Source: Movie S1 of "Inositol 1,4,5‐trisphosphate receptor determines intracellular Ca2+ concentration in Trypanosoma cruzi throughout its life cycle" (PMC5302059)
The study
The authors made Trypanosoma cruzi, the parasite that causes Chagas disease, express the calcium indicator R-GECO1 (red, brighter when it binds calcium), and used it to measure calcium inside the parasite at different life-cycle stages and in parasites with reduced expression of an IP3 receptor.

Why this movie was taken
It belongs to the live imaging of parasites inside mammalian host cells. 3T3-Swiss albino (mouse) cells were infected with R-GECO1-expressing trypomastigotes and filmed when heavily infected; the paper says the field contains both amastigotes and trypomastigotes within host cells. Inverted Olympus microscope. The file is a single transmitted-light panel with an overall violet-blue tint; this colour is not the calcium signal. A fluorescence view of the same field was supplied as part B and is not seen here. 14 frames; frame interval, total duration and time after infection are not stated for this movie, and there is no clock, label or scale bar in the frames seen.

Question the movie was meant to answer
What do the parasites inside heavily infected living host cells look like, and what, if anything, changes over the recording?

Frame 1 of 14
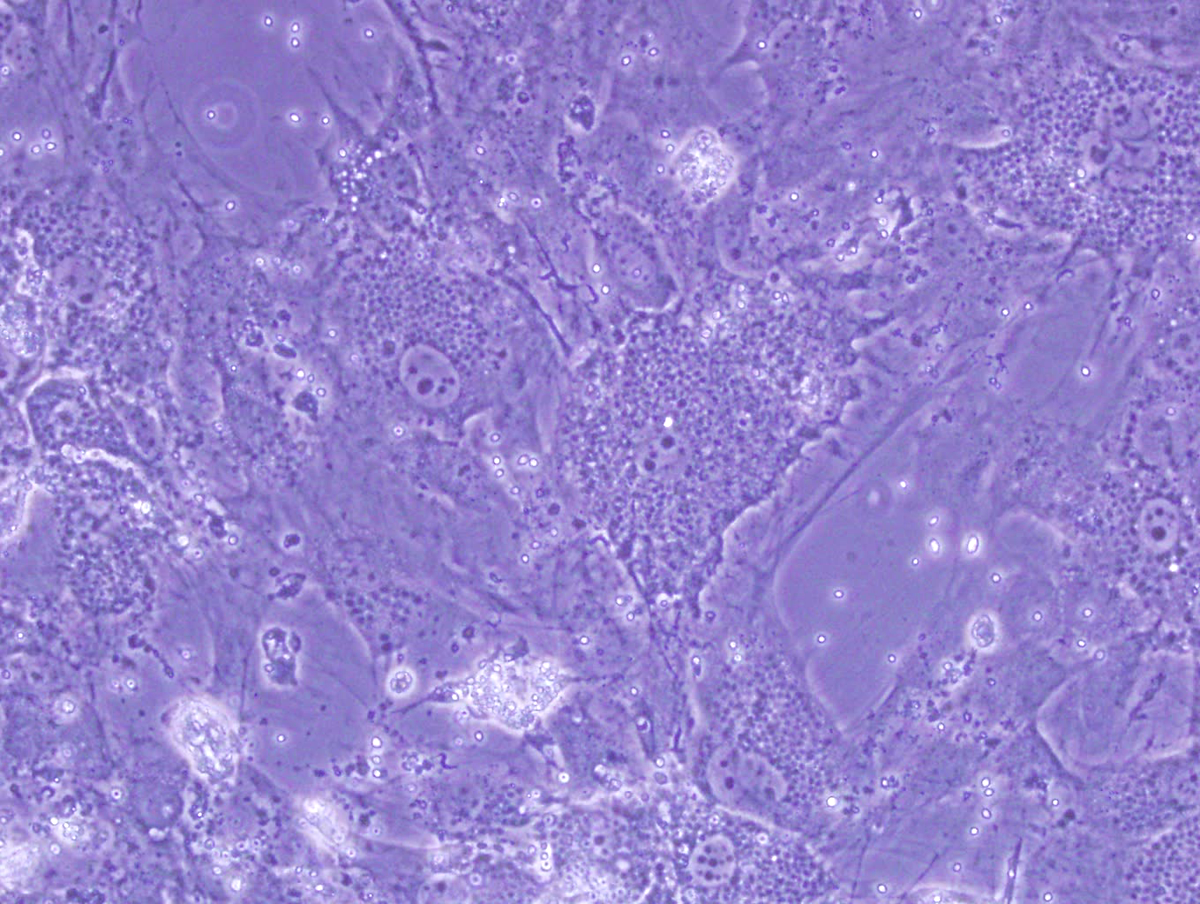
The mouse fibroblasts have become nurseries for Trypanosoma cruzi: several flat, still-attached cells are packed with small, round, phase-dark bodies that fit amastigotes, the dividing stage. From other work, trypomastigotes invade, escape their vacuole into the cytosol, shorten their flagellum and multiply as amastigotes over several days. They then become flagellated, motile trypomastigotes that burst the cell and spread.

Here the parasites fill the cytoplasm around the host nuclei but spare the nuclei themselves, which remain recognisable by their dark nucleoli, as expected for growth free in the cytosol. Infection is uneven, since smooth, apparently parasite-poor cells lie beside crowded ones. In the large central cell the round contents look coarser and less regularly packed than in its neighbours; a still cannot show why. A few contracted, bright cells are probably detaching or dying, whether from parasite load or another cause.

A few slender, curved dark bodies lie singly, away from the packed cytoplasm. The clearest is S-shaped and sits beside a small cluster of round bodies below the contracted, spindle-shaped cell. Their shape fits trypomastigotes. The small refractile spheres scattered over the layer could be released parasites or cell debris.

The study asks how parasite calcium varies with stage, but transmitted light reports no calcium. What these frames can test is movement: trypomastigotes should bend their whole body, while amastigotes should keep a round shape and nearly keep their place.

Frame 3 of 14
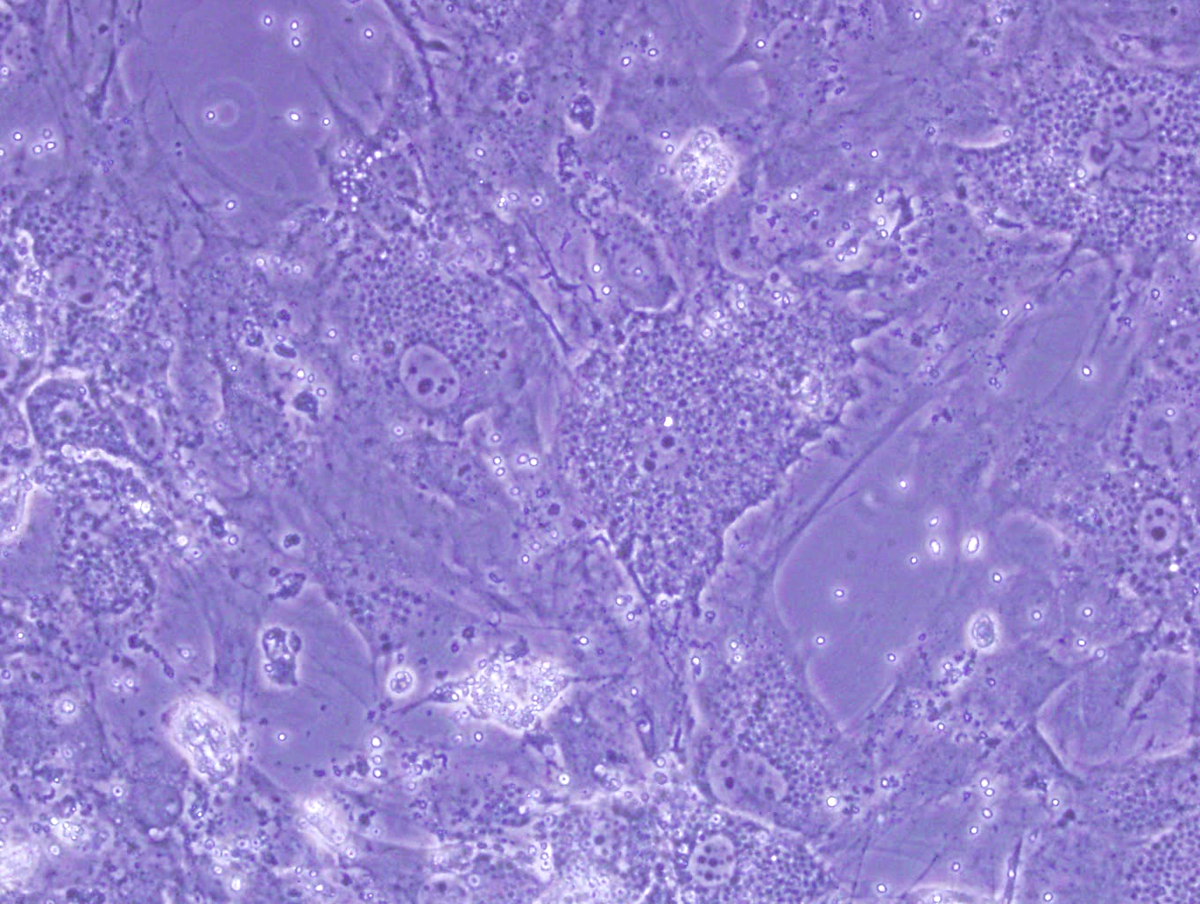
Trypomastigote-like parasites are beating: below the contracted, spindle-shaped cell, the slender dark body beside the cluster of round bodies changes from an S to a hook without leaving its place, and a second one among debris beyond the rounded, bright cell uncurls from a loop to a J. Such bending fits a flagellum attached along the body and working against something that holds the parasite. Whether either lies in, on or under a host cell cannot be told.

The large central host cell shows a different movement. Its small round bodies jostle by about an eighth of their spacing per frame, in no common direction, around nucleoli and a ragged border that hold their places. Many can be followed from frame to frame, so the pattern loosens gradually rather than being replaced. In the neighbouring cell just below, the amastigote-like bodies keep their beaded packing, which a focus change alone could not explain.

The central cell's bodies are round and shift without bending, so they look more like amastigotes or vesicles loosened in a fluid cytoplasm than like swimming trypomastigotes. No host cell bursts, and most of the refractile spheres outside stay put. Without a known frame interval, speeds cannot be judged.

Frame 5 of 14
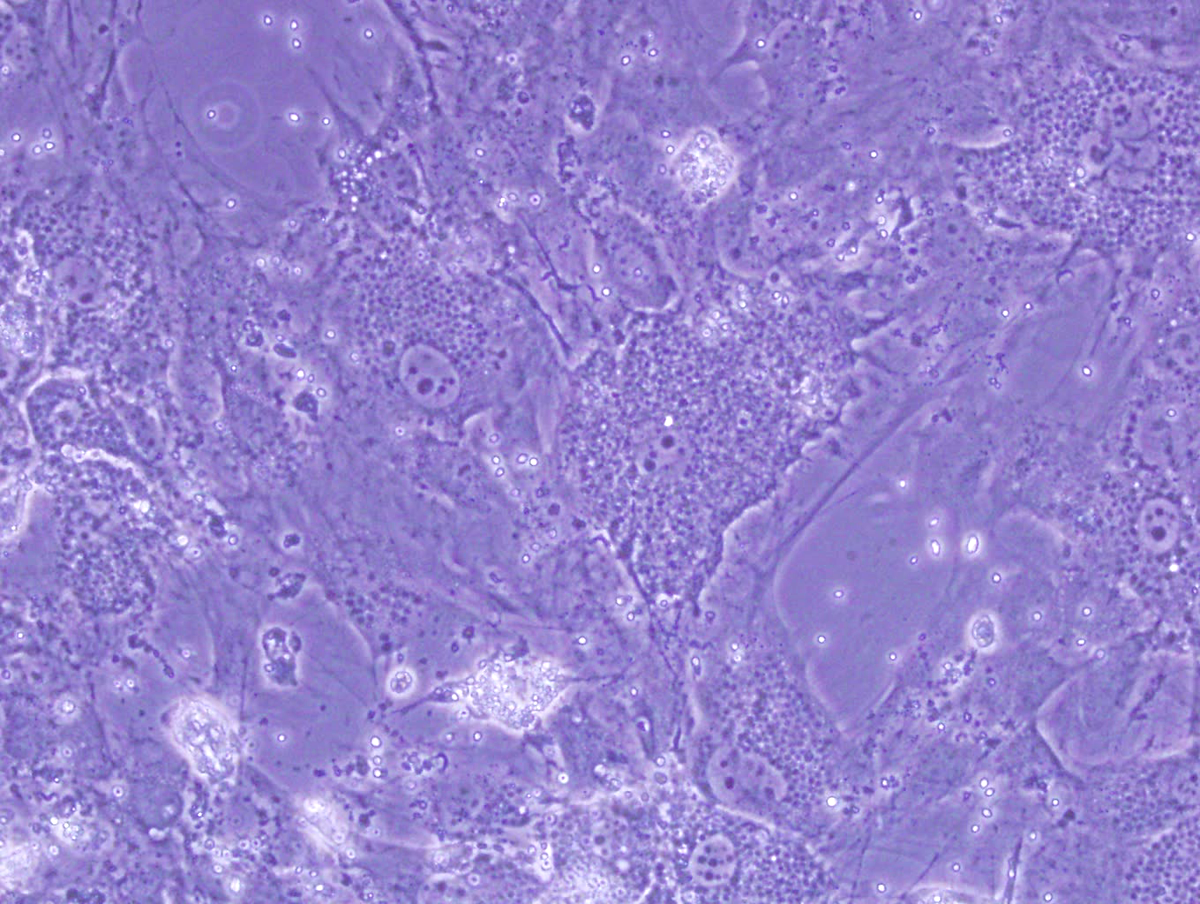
The round bodies in the central host cell keep jostling in small, independent steps, with no shared drift, while its nucleoli and scalloped border stay where they were. That argues against host contraction or bulk cytoplasmic flow, which would carry neighbours together. Each step bears no relation to the one before, so the bodies wander rather than swim, as expected of particles loose in a fluid cytoplasm. Passive jostling is therefore the simplest reading; small kicks from the parasites' own short flagella may add to it, since amastigote flagella were found to beat inside host cells in other work (PMC10128032).

The amastigote-like bodies in the cell below again keep their packing around the nucleus, so its cytoplasm, or their crowding, still holds them.

Active bending goes on elsewhere. The slender parasite beside the round cluster opens from a hook into a wider C, and the second one goes from a J to a shallow V, both in place. The contracted, bright cells stay attached, and I see no release of parasites.

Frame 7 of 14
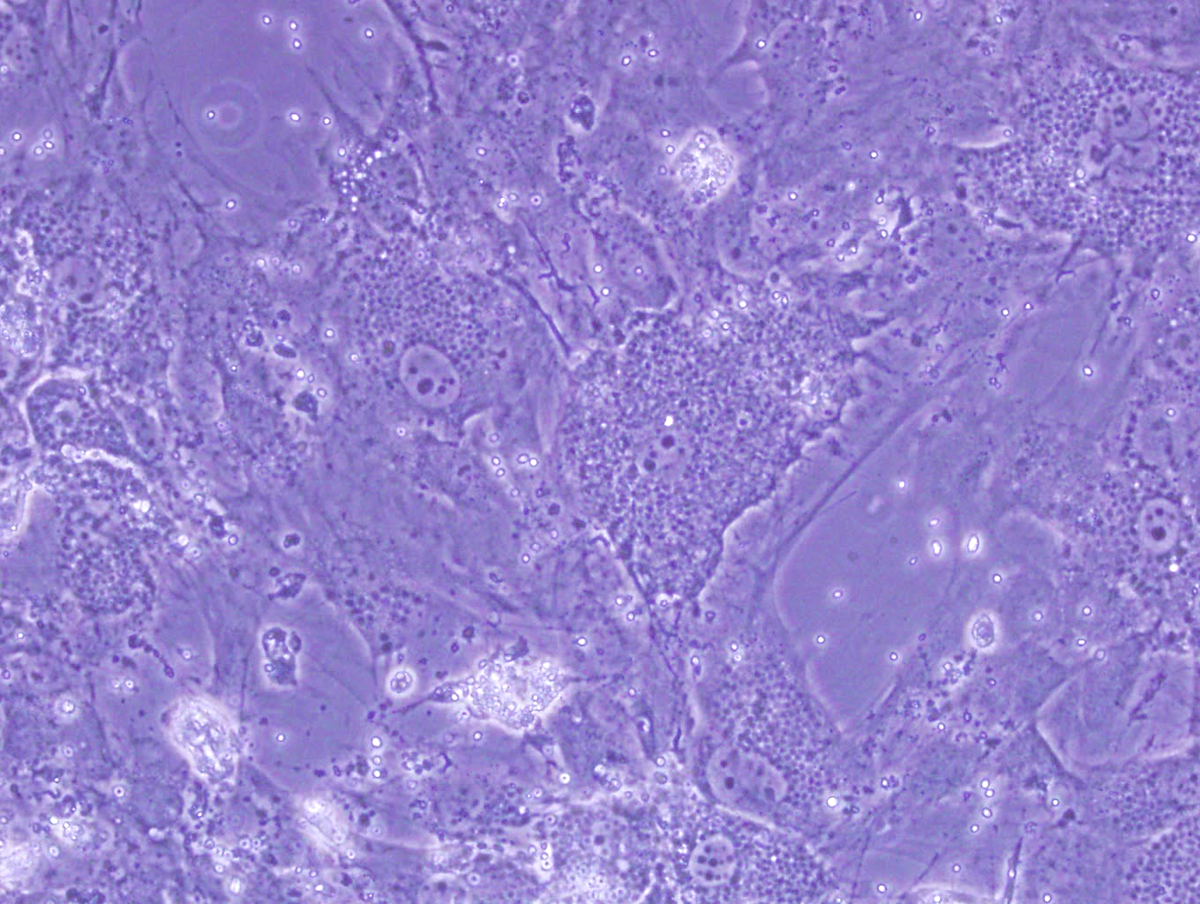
The trypomastigote-like parasites keep beating in place: the slender one beside the round cluster sharpens from a smooth C into an angled bracket, and the one among the debris passes from a V through an arch to a wave. Their bodies take a clearly different form within one or two frames, which the round bodies in the central cell never do.

Those round bodies go on wandering at about the same level, right into the cell's tapering lower end, while the host nucleoli and scalloped border stay put; there is no sign of a build-up to rupture. The amastigote-like bodies in the cell below keep their packing. The two neighbouring cells therefore differ in how freely their contents move, which need not mean a difference in parasite stage.

Over the smooth, parasite-poor area beside the central cell, a blurred body stays nearly in place but changes from a faint smear to a compact spot with a surrounding ring and then to a small oval. It is probably out of focus above the cell layer, turning or tilting in the medium. Nearer the edge of the field, a slender body in better focus also turns over: it appears end-on as a bright dot, then elongated, then curled. That makes a tumbling parasite a reasonable guess for the blurred body too, although loose debris is not excluded. No host cell is seen releasing either.

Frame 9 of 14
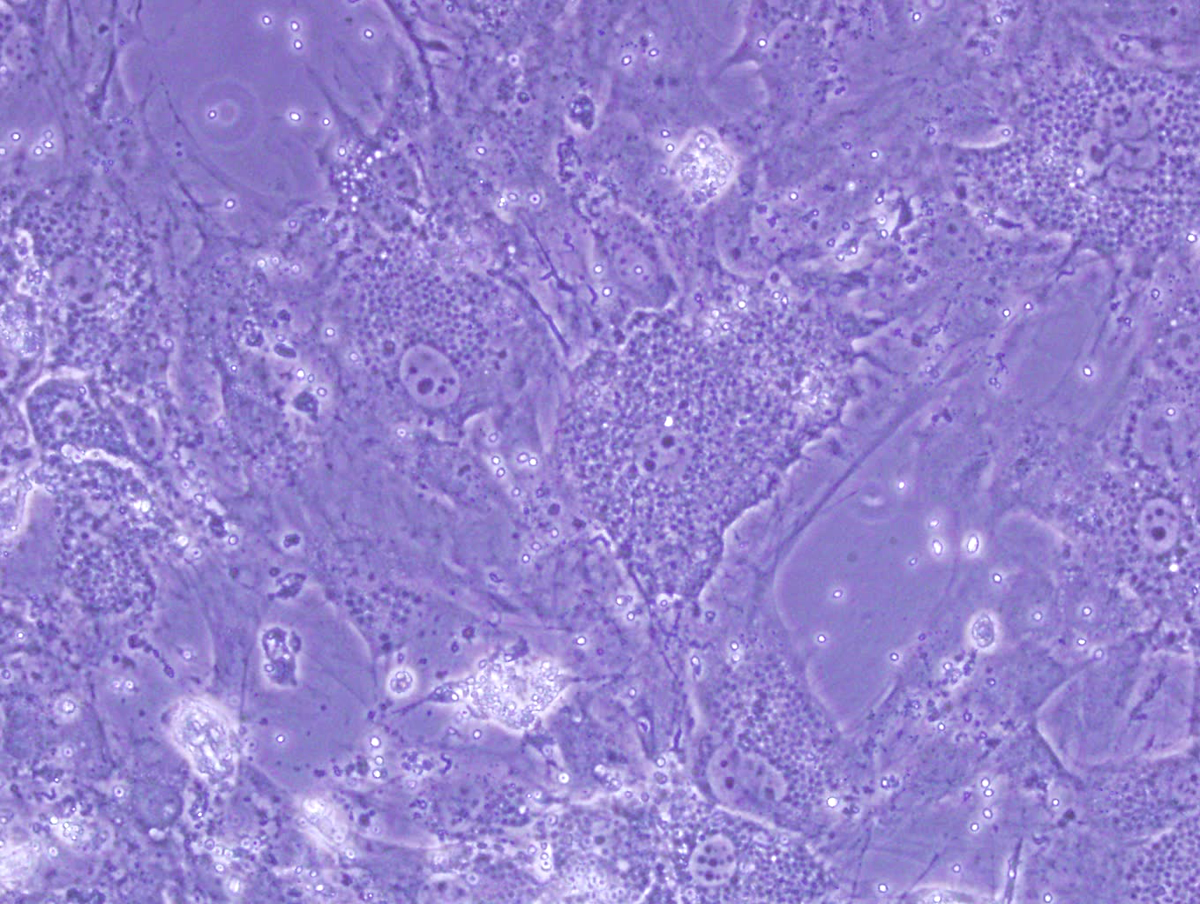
The round bodies in the central host cell keep wandering at about the same level while the host nucleoli and scalloped edge hold, so this interval adds persistence rather than a new stage.

A useful comparison lies in the neighbouring area, where a small, loose cluster of round, amastigote-like bodies inside a flat cell has room to move yet keeps its arrangement. Crowding alone therefore does not explain why amastigotes stay put; a firm host cytoplasm probably holds them. By the same argument, the central cell's cytoplasm has probably become more fluid.

Below the contracted, spindle-shaped cell, a body that was compact and blurred lengthens into a slender, spindle-like shape and then bends. It probably rolled from end-on to side-on, as a trypomastigote lying over the layer would. Just beyond it, the parasite beside the separate cluster of round bodies folds from a bracket into a zigzag, still in place. The spindle-shaped cell itself stays attached by its tapered ends, and its small refractile bodies shift only slightly, if at all. The blurred body over the smooth cell still changes shape nearly in place, and no host cell ruptures.

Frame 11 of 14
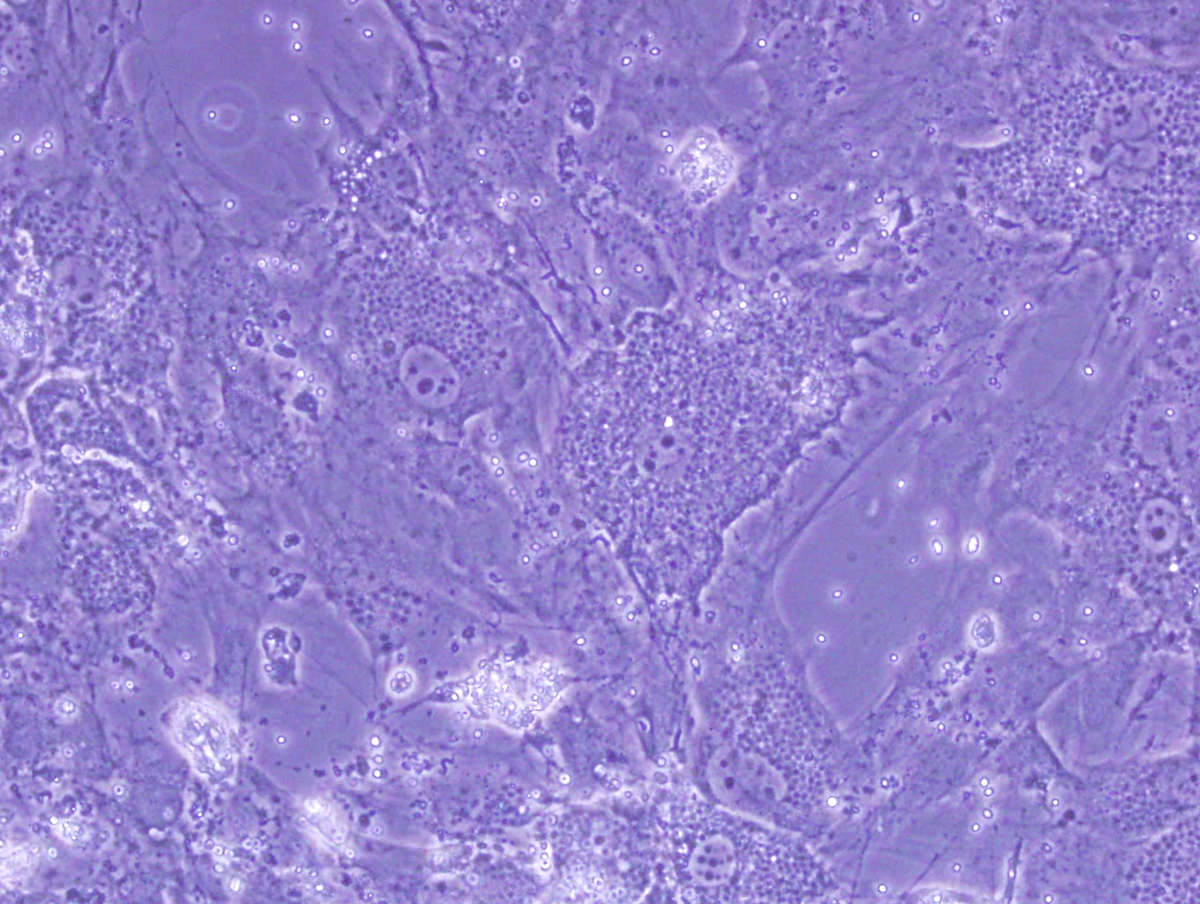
The round bodies in the central host cell keep wandering at much the same level while the host nucleoli and scalloped border hold. A small refractile granule beside the nucleoli also stays put, and the bodies next to the nucleus move least, so something, perhaps remaining cytoskeleton around the nucleus, still anchors that region.

The amastigote-like bodies in the cell below, and in the neighbouring infected cell with the large oval nucleus, keep their packing. In a further crowded cell, beyond that one, the round bodies jostle gently, less than in the central cell. The freedom of the contents is therefore graded from one host cell to the next. This could follow the condition of each host cytoplasm, and says little about parasite stage by itself.

The slender parasite beside the small round cluster passes from a zigzag to a nearly straight, wavy line and back, a clear body wave without travel. Over the smooth cell, the blurred body's crescent turns from lying crosswise to standing nearly upright, with little travel. This favours rotation near one spot, but drifting debris could do the same. No host cell ruptures or visibly releases parasites.

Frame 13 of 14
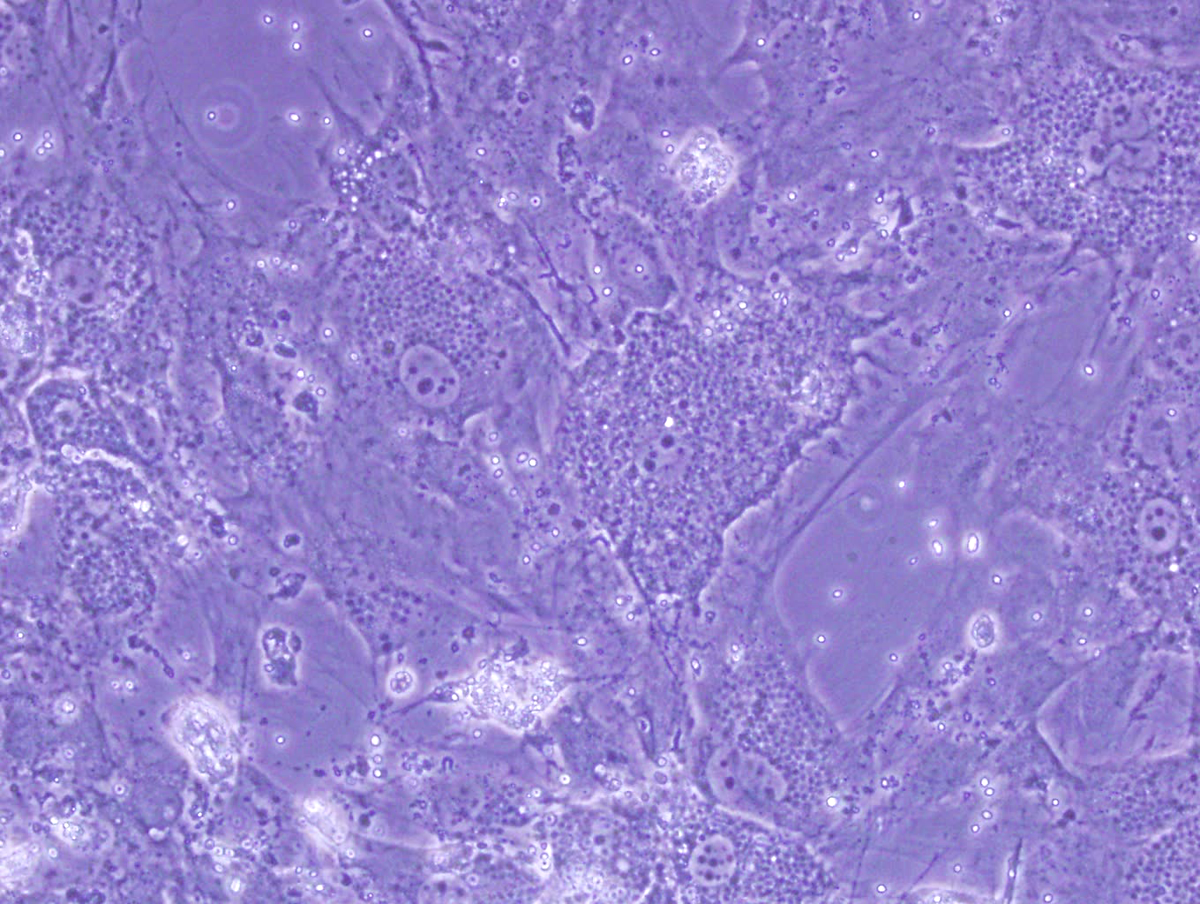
The round bodies in the central host cell keep wandering at about the same level, including those around the refractile patch near its smooth neighbour, while the host nucleoli and scalloped border hold.

In the infected cell with the large oval nucleus, the amastigote-like bodies keep their close packing, and its nucleoli also stay in place. Their contrast varies slightly, probably through focus, without the bodies changing neighbours. That supports real movement in the central cell, since focus alone would not displace bodies there and leave these in order.

The slender parasite beside the small round cluster folds from a zigzag into a narrow arch, and the one nearer the spindle-shaped cell goes from a small curl to a long, shallow bow. Both keep their places, so these parasites are beating or turning without swimming away.

Over the smooth cell, the blurred body goes from an upright streak to a compact spot. Rotation alone, which I favoured earlier, is therefore less secure: tilting toward the viewer or a change in height could contribute, and the body may still be a parasite or debris. No host cell ruptures or visibly releases parasites.

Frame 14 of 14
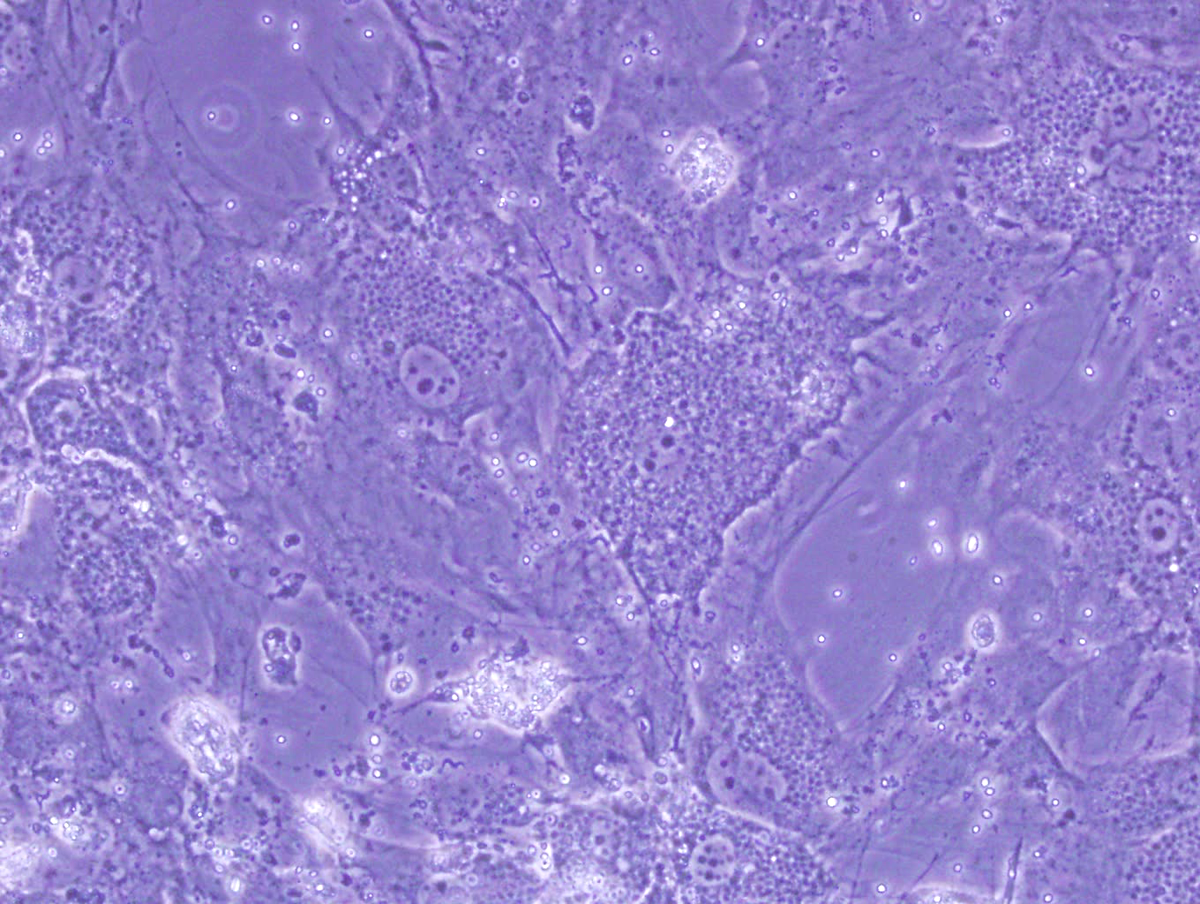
A trypomastigote-like parasite is still beating as the movie ends. Beside the small cluster of round bodies below the contracted, spindle-shaped cell, the slender dark body opens from a narrow arch into a shallow wave without leaving its place. It has kept changing form throughout the recording, so a passive strand of debris is now unlikely; I still cannot tell whether it lies in, on or under a cell. A second slender body, closer to the spindle-shaped cell, curves from a bow into a U.

The round bodies in the central host cell are still jostling around fixed nucleoli, within an intact scalloped border, and those in the cell below keep their packing. The central cell's bodies have wandered a little farther with time, as a random walk would, and none has been seen to bend or swim. The blurred body over the smooth cell returns from a compact spot to an elongated shape, still unidentified.

Overall, the recording supports round amastigotes held in most infected cells, loosely jostling bodies in one, and a few trypomastigotes beating in place outside the packed nests, without visible rupture or release. It says nothing about their calcium.

